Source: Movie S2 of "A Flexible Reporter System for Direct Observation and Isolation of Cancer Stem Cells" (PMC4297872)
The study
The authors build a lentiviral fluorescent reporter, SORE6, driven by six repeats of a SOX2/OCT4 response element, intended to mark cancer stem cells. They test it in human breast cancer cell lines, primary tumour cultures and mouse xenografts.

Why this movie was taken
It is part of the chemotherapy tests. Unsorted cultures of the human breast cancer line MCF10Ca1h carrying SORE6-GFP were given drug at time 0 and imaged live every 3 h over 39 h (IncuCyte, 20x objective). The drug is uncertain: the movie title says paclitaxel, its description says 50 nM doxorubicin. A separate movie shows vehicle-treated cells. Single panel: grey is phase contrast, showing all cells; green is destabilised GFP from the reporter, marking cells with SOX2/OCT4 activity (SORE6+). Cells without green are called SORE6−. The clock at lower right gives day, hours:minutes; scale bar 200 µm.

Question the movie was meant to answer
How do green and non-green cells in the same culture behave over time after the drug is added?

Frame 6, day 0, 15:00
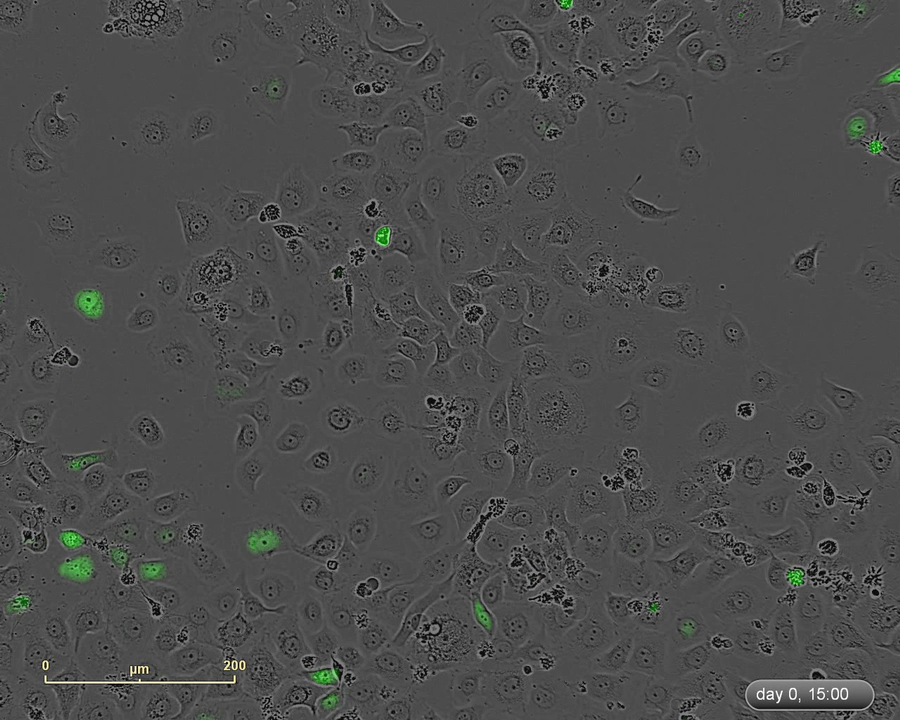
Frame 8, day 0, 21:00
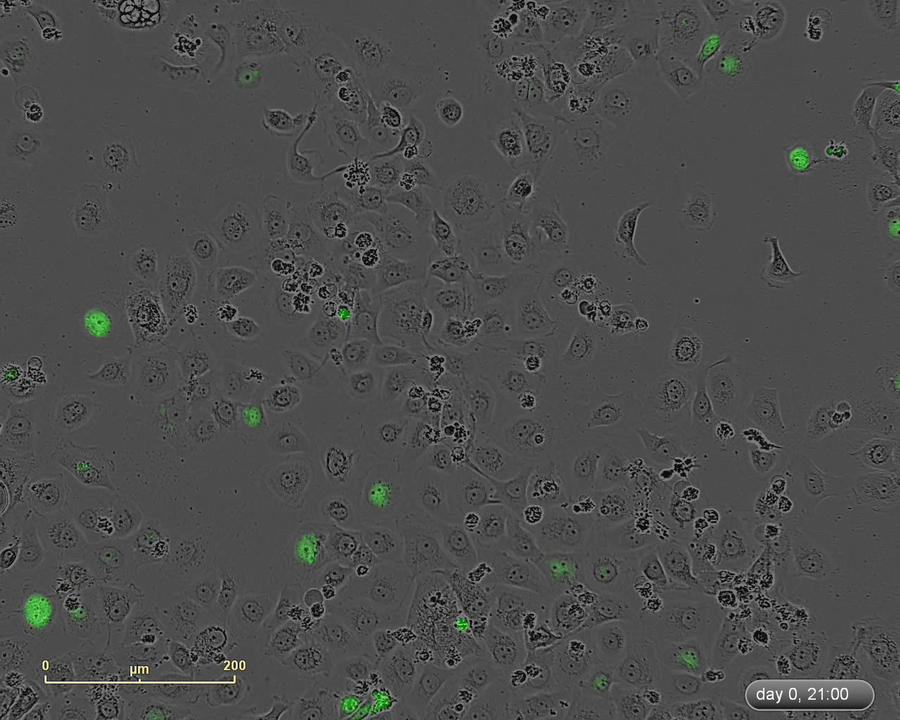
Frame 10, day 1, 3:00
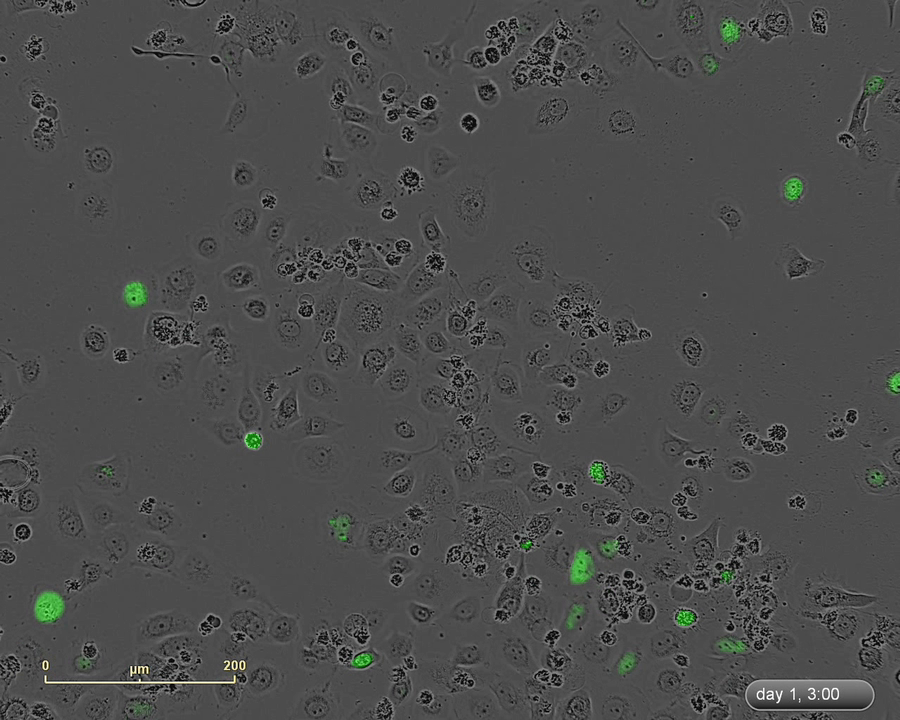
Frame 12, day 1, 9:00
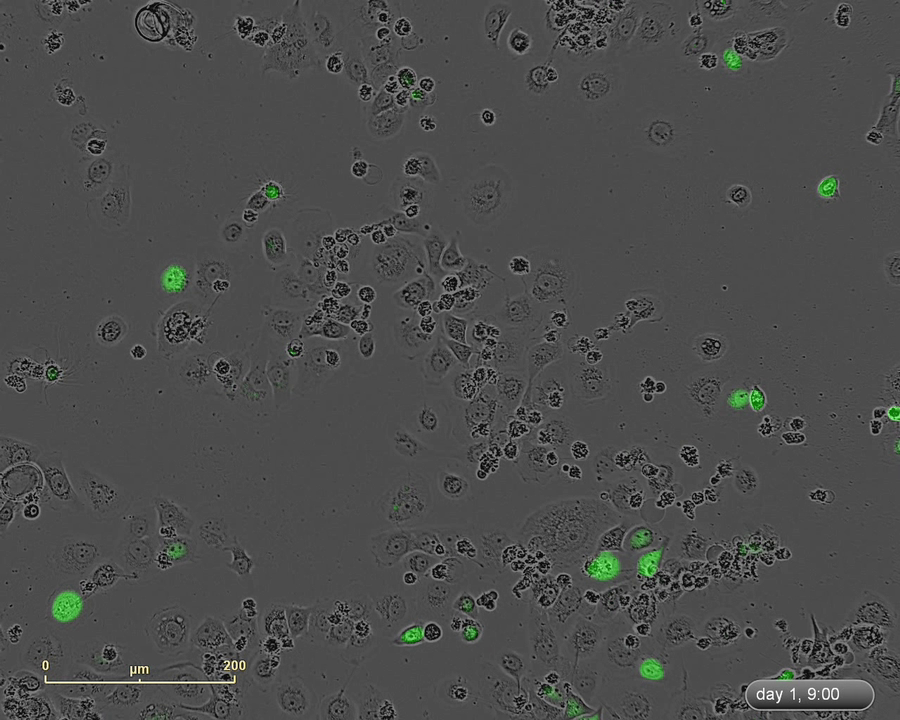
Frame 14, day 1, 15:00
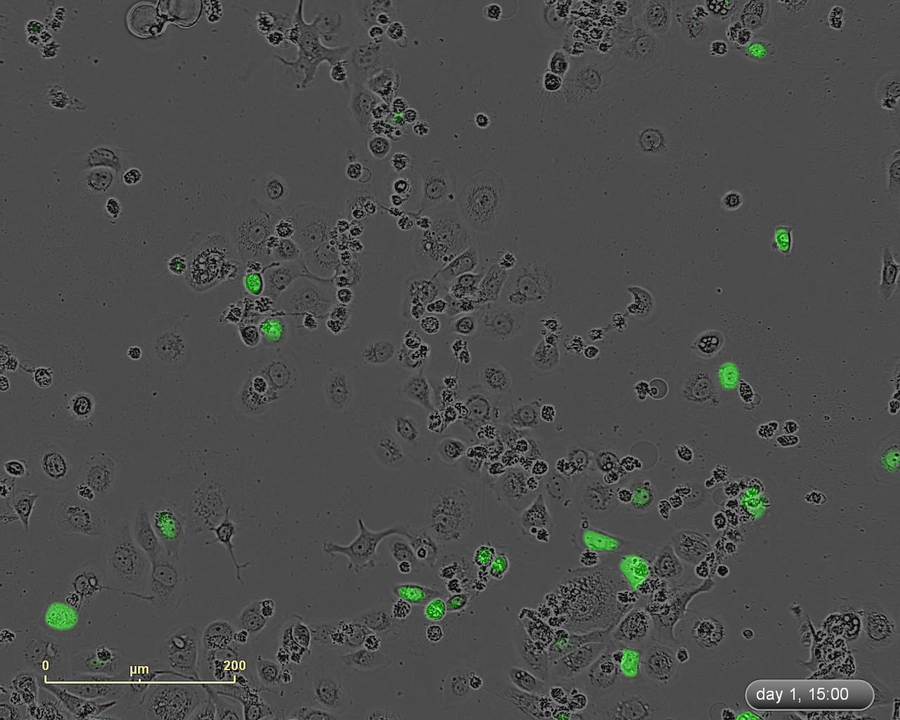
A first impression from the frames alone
Two SORE6+ cells collapse while against large vacuolated cells, one after about 18 h of travelling together. Seen: the isolated left-hand SORE6+ cell and a vacuolated SORE6− cell stay within a few tens of µm and drift the same way from 21 to 36 h. By 36 h they touch and the SORE6+ cell has shrunk; at 39 h probably only a faint remnant lies on the vacuolated cell. Earlier, an elongated SORE6+ cell beside the lower-central vacuolated cell collapsed to a bright fragment against it by 18 h. Inference: large vacuolated cells may kill or consume live neighbours (cannibalism or entosis-like uptake), not only collect debris. Established: live-cell cannibalism and chemotherapy-induced engulfment are known in cancer cells. Alternatively, drug-dying cells happened to lie next to them; two cases are too few to exclude chance.

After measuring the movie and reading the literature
Dying reporter-positive cells beside vacuolated cells: probably chance
In one drug-treated culture, two green 'stem-like' cells died touching large bubbly cells, but only 3 of about 40 dying green cells were found near one, and the movie cannot show whether contact or dying came first.

The first reader proposed that large vacuolated cells kill or consume live SORE6+ neighbours. The decisive test, death hazard with and without contact, cannot be run on one field sampled every 3 h. What can be said is narrower: 2 deaths at contact are real, the long companionship is not, and killing is unsupported.

In the left pair the green cell stays bright until 33 h, halves in area and rounds up against the vacuolated cell by 36 h, and is a granular corpse at 39 h. Corrected for stage jitter, the two did not share a path over 21-33 h, though they stayed within tens of µm. The vacuolated cell then moved about 46 px towards the green cell during the very interval of collapse, so the order is unknown. The corpse ends outside it.

In the lower-central case a green cell beside the giant is a corpse on its border by 18 h, overlaps it at 21 h and has no green above threshold at 24 h. Uptake, detachment and GFP loss look alike here.

Across the field, 3 of 40 green corpses lay within 20 px of a vacuolated cell's edge, against 10 of 160 other green sightings (p = 0.73). At 10 px the figures lean towards contact: 4/42 against 4/160 (p = 0.06), or 3/40 after linking duplicates (p = 0.14); a first count at 40 px from the centre gave p = 0.058. A small contact effect, or corpse gathering, is thus not excluded. One bright green cell touched or nearly touched the giant at 33, 36 and 39 h and stayed spread; it is a single survivor and supplies most live contact sightings. Counts and vacuolated outlines are by eye. The undrugged movies showed no such event in sampled frames, but green deaths there are few.

The ordinary account is drug death in a dying culture, with corpses lying beside, or being gathered by, large cells. Cause and uptake are untested. The paper's Figure 4 and text report drug killing and SORE6+ enrichment, not engulfment. Its Figure 2D legend notes SORE6+ loss when colonies meet, without drug. The nearest work opened, PMC10669708, already shows doxorubicin-treated MCF7 cells engulfing live neighbours and keeping vacuoles; PMC9632905 and PMC6006149 add mechanism and other drugs. Only SORE6+ prey would be new, and that is not established. Low interest.

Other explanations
1. Corpse collection (efferocytosis): vacuolated cell moves to a cell already dying. About 14%. For: 46 px approach in case A during collapse; in B green gone at 24 h while dark granular bodies lie on the giant; the tight-distance lean towards corpses is what this predicts. Against: corpse A not taken up by 39 h.
2. Live-cell killing or cannibalism: about 5%. For: contact and collapse in the same 3 h; tight-distance lean (p = 0.06-0.20); known after chemotherapy in other lines. Against: no live cell seen inside, corpse A outside, one survivor through 6 h of contact, no excess at 20-40 px.
3. Entosis (green cell invades): about 2%. No intact inner cell resolved.
4. Image artefact: about 1%. Jitter explains part of the apparent joint drift, not the deaths.

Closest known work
PMC10669708 (nearest; passages read): doxorubicin-treated MCF7 cells engulf and degrade vital neighbours and then keep large vacuoles for hours. Same: doxorubicin (if that was the drug here), breast cancer, vacuolated large cells. Differs: senescent p53 wild-type MCF7, 250 nM, internalised cells shown; none resolved here. It cites Tonnessen-Murray and colleagues (not opened).
PMC9632905 (passages read): doxorubicin-senescent MCF-7 engulf untreated prey, IncuCyte days 3-8, two colours.
PMC6006149 (passages read): treated cells engulf and kill neighbours after radiation, oxaliplatin or cisplatin; with paclitaxel, cell-autonomous and non-cell-autonomous death in treated cells and apoptosis in untreated neighbours. HCT116 and MCF7 co-cultures.
Abstracts only: PMC3022573 (mammary epithelial efferocytosis), PMC3409234, PMC5505699.
Left as new: only that the prey would be SORE6+ cells, which this movie does not establish.

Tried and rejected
The first corpse count treated the case B corpse at 21 h as live and may have repeated corpses; corrected and recounted by edge distance (duplicates linked when within 40 px in consecutive frames, without drift correction). My earlier wording that green cells touched the giant for about 9 h is narrowed to one cell over 33-39 h; at 30 h its gap was 18 px with another cell between. Automatic phase footprint failed, so lamella loss is by eye. Drift by phase correlation is the median of three regions and reliable only where they agree; at 21-24 h they disagree. A drift call crashed and was redone. Vacuolated-cell positions and radii (25 and 50 px) are set by eye. Death hazard per cell not possible.

